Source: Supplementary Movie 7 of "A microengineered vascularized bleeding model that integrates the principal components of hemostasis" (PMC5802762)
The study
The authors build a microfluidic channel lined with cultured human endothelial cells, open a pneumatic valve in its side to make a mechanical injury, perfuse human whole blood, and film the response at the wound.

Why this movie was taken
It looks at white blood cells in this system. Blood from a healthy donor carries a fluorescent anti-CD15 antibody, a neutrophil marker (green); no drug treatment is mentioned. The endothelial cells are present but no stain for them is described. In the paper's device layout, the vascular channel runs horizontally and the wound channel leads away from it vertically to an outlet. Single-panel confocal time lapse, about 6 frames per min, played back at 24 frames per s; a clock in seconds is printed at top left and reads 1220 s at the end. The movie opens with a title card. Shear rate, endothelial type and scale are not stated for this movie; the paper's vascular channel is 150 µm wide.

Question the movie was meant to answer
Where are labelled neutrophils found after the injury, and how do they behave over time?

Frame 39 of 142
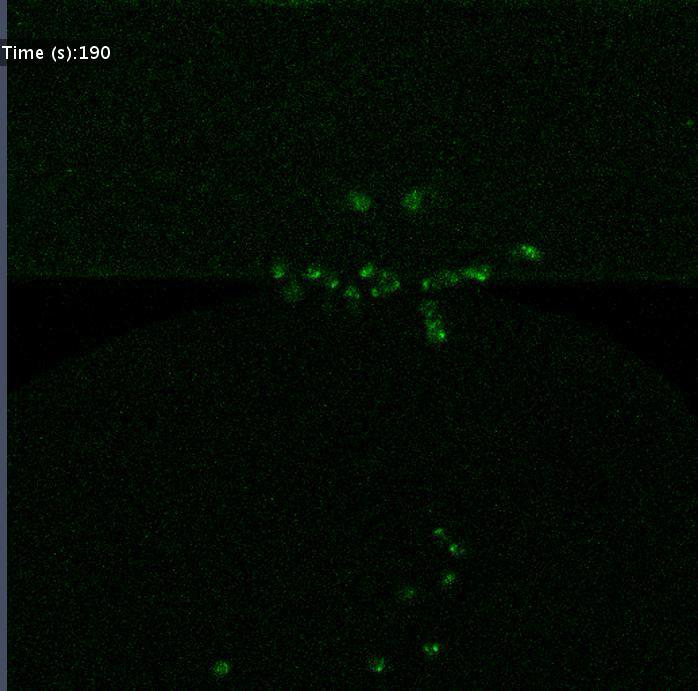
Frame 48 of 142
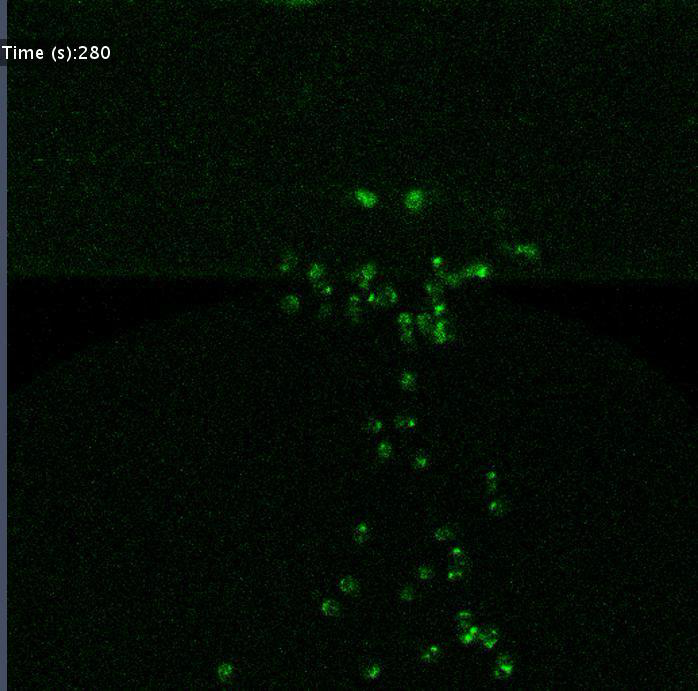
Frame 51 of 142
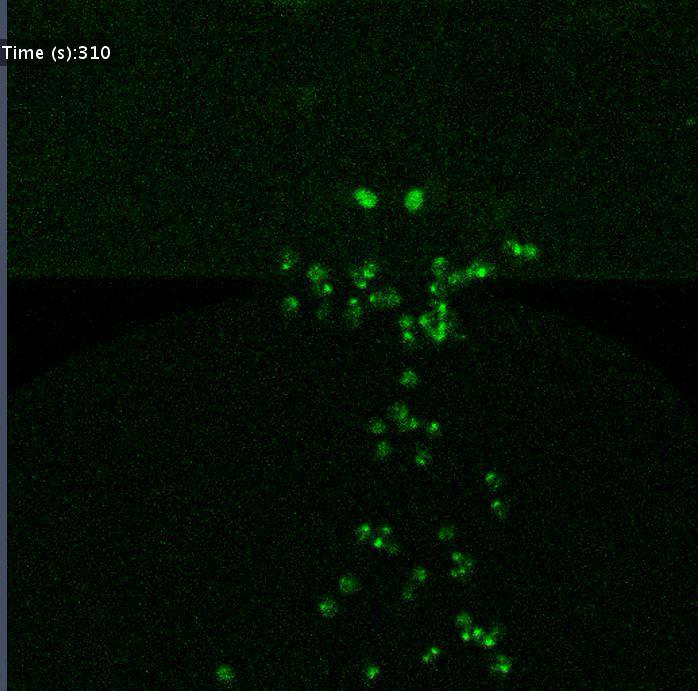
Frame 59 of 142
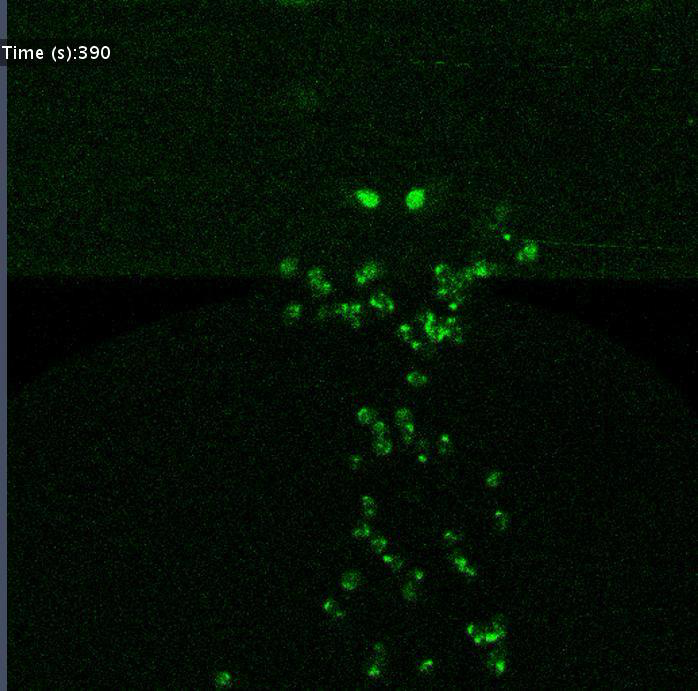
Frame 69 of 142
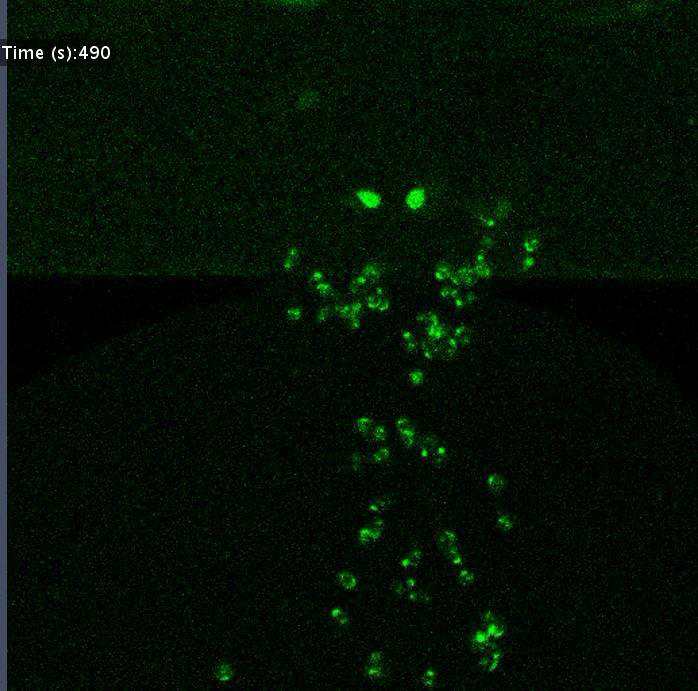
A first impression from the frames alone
Several fixed lumen cells fill smoothly with anti-CD15 at staggered times, while cells in the wound do not. Seen: two blurred bodies at 130 s brighten in place until near display maximum by about 400 s. A third, near the opposite side, and a fourth, beside the lumen crawlers, become visible at about 310-370 s and brighten slowly to the end. All are smooth and immobile. Wound cells are patchy, and many reshape; the isolated fixed deep cell shows no comparable rise. Inference: these may be dying cells admitting antibody in sequence, possibly injured endothelial cells rather than neutrophils, with flowing plasma renewing the label. If so, the CD15 signal in the vessel partly reports cell damage. Cells entering focus, or label binding continuously from fresh plasma, remain alternatives.

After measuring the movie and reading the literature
Neutrophil stain slowly fills fixed vessel-wall bodies
In one movie of a blood-vessel-on-a-chip, an antibody meant to mark neutrophils also builds up smoothly in four fixed oval bodies, three of which lie inside faint cell-shaped outlines and so look like nuclei of injured vessel-lining cells, although no test of cell identity or cell death was done.

What is missing comes first. No dead-cell dye, endothelial marker, isotype control or z-stack exists for this movie, and 0 of 5 other movies opened shows an unambiguous nuclear fill with a different label. Cell identity is therefore inferred and cause is untested.

What is seen is solid. Four of four named bodies in the vessel brighten in place and look smooth. Two appear at 120 s and level off by about 400-600 s; two become detectable at about 240-250 s and still rise at 1220 s. A whole-image brightness step of about 1.36-fold was removed and does not explain this. Their texture is smoother (CV 0.15-0.27) than 36 of 37 other labelled blobs, with one overlapping. The contrast with wound cells is less secure: the one isolated deep cell followed is flat after correction, but 5 of 30 wound-side positions also brighten by 1.26-1.71-fold, possibly because crawling cells gather there. One body moves 13 pixels while filling, and the brightest pair nears the display ceiling.

Averaged frames show that three of the four bodies sit inside a faint one-sided outline, and that one of two bodies at the opposite wall has a tail of about 100 pixels. In the three outlined bodies the oval keeps its size while brightening, which argues against focusing. In two of three measured, the outline levels off while the oval keeps rising. If the lumen is the paper's 150 µm, the ovals are about 12 x 8 µm, as expected for nuclei of spread endothelial cells. I put that identity at about 70% for these three, and membrane leak as the route at about 55%. The fourth body lacks an outline, grows and shifts, and may equally be a dying leukocyte. The idea that cells die in sequence is weak: rates differ more than starting times.

The setting fits. In Movie 6, annexin V rises at four of four positions by the wound and not at an intact one, and the paper reports membrane-stain loss there. But HUVECs can expose phosphatidylserine without dying, and that is another experiment.

The source's text, captions, Fig. 4, Supplementary Fig. 6 and review file do not mention the bodies. Antibodies staining leaky cells is established knowledge. What is left as new is a caution, from one movie: fixed smooth CD15-positive bodies in this vessel should not be counted as neutrophils without a DNA dye, CD31 and an isotype control.

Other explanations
1. Adherent leukocytes (dying neutrophil, eosinophil, monocyte) filling or binding label: about 15% for the three outlined bodies, about even odds for F4, which sits among crawlers. Outlines argue against it in 3 of 4.
2. Surface, Fc, dye or endocytic uptake by endothelial cells without membrane rupture: about 15%. Smooth oval cores in a few cells argue against it; not tested. CD15-type antigen on HUVEC was not settled by the search.
3. Entering focus: about 7%. Core width constant in 3 of 4, asymmetric outlines, only slow 3-6 px image drift; F4's core does change size, and there is no z-stack.
4. Gain step alone: excluded; it is about 1.36x, and bodies rise several-fold outside it.
5. Cells arriving already bright: excluded for P1, P2 and T3; not for part of F4's signal.
6. Extracellular DNA or NETs: not excluded; constant oval cores do not suggest it.

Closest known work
Nearest opened: PMC5802762 (the source). Same: device, injury, endothelial cells by the wound exposing PS and losing membrane stain. Different: no antibody build-up in fixed oval bodies, no mention that CD15 signal may include non-neutrophils. That is what is left as new.
PMC13671985 (opened, keyword passages): endothelialized bleeding model with C1q; no nuclear or antibody filling in the passages found.
PMC13440824 (opened, keyword passages): endothelialized bleeding model; proposes release of TG2 from damaged endothelial cells; no antibody entry found.
PMC10231993 (opened, keyword passages): HUVECs expose PS without death, so annexin V in Movie 6 does not prove leak.
PMC12462741 (opened, keyword passages): loss of viability and non-specific binding as staining artefacts in flow cytometry.
PMC5148600 (abstract only): deliberate membrane pores admit labelled IgG. PMC8110618 (abstract only): cyanine-labelled conjugates bind dead cells.

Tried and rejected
Focus drift: not supported by core width in 3 of 4 bodies, edge or speck position. Gain step as cause: measured and divided out. Repeat in Movies 1, 3, 4, 6 and 9: none unambiguous; Movie 4's faint oval left as ambiguous. Ordered "sequence" of cells: not kept, onsets fall in two close pairs. Exponential fits for F4 and the top-wall body: not used, F4's time constant ran to its bound. Spread as far as the opposite wall: dropped from the main claim, because it rests on one tailed body. Literature searches found no direct precedent; title-and-abstract search only.

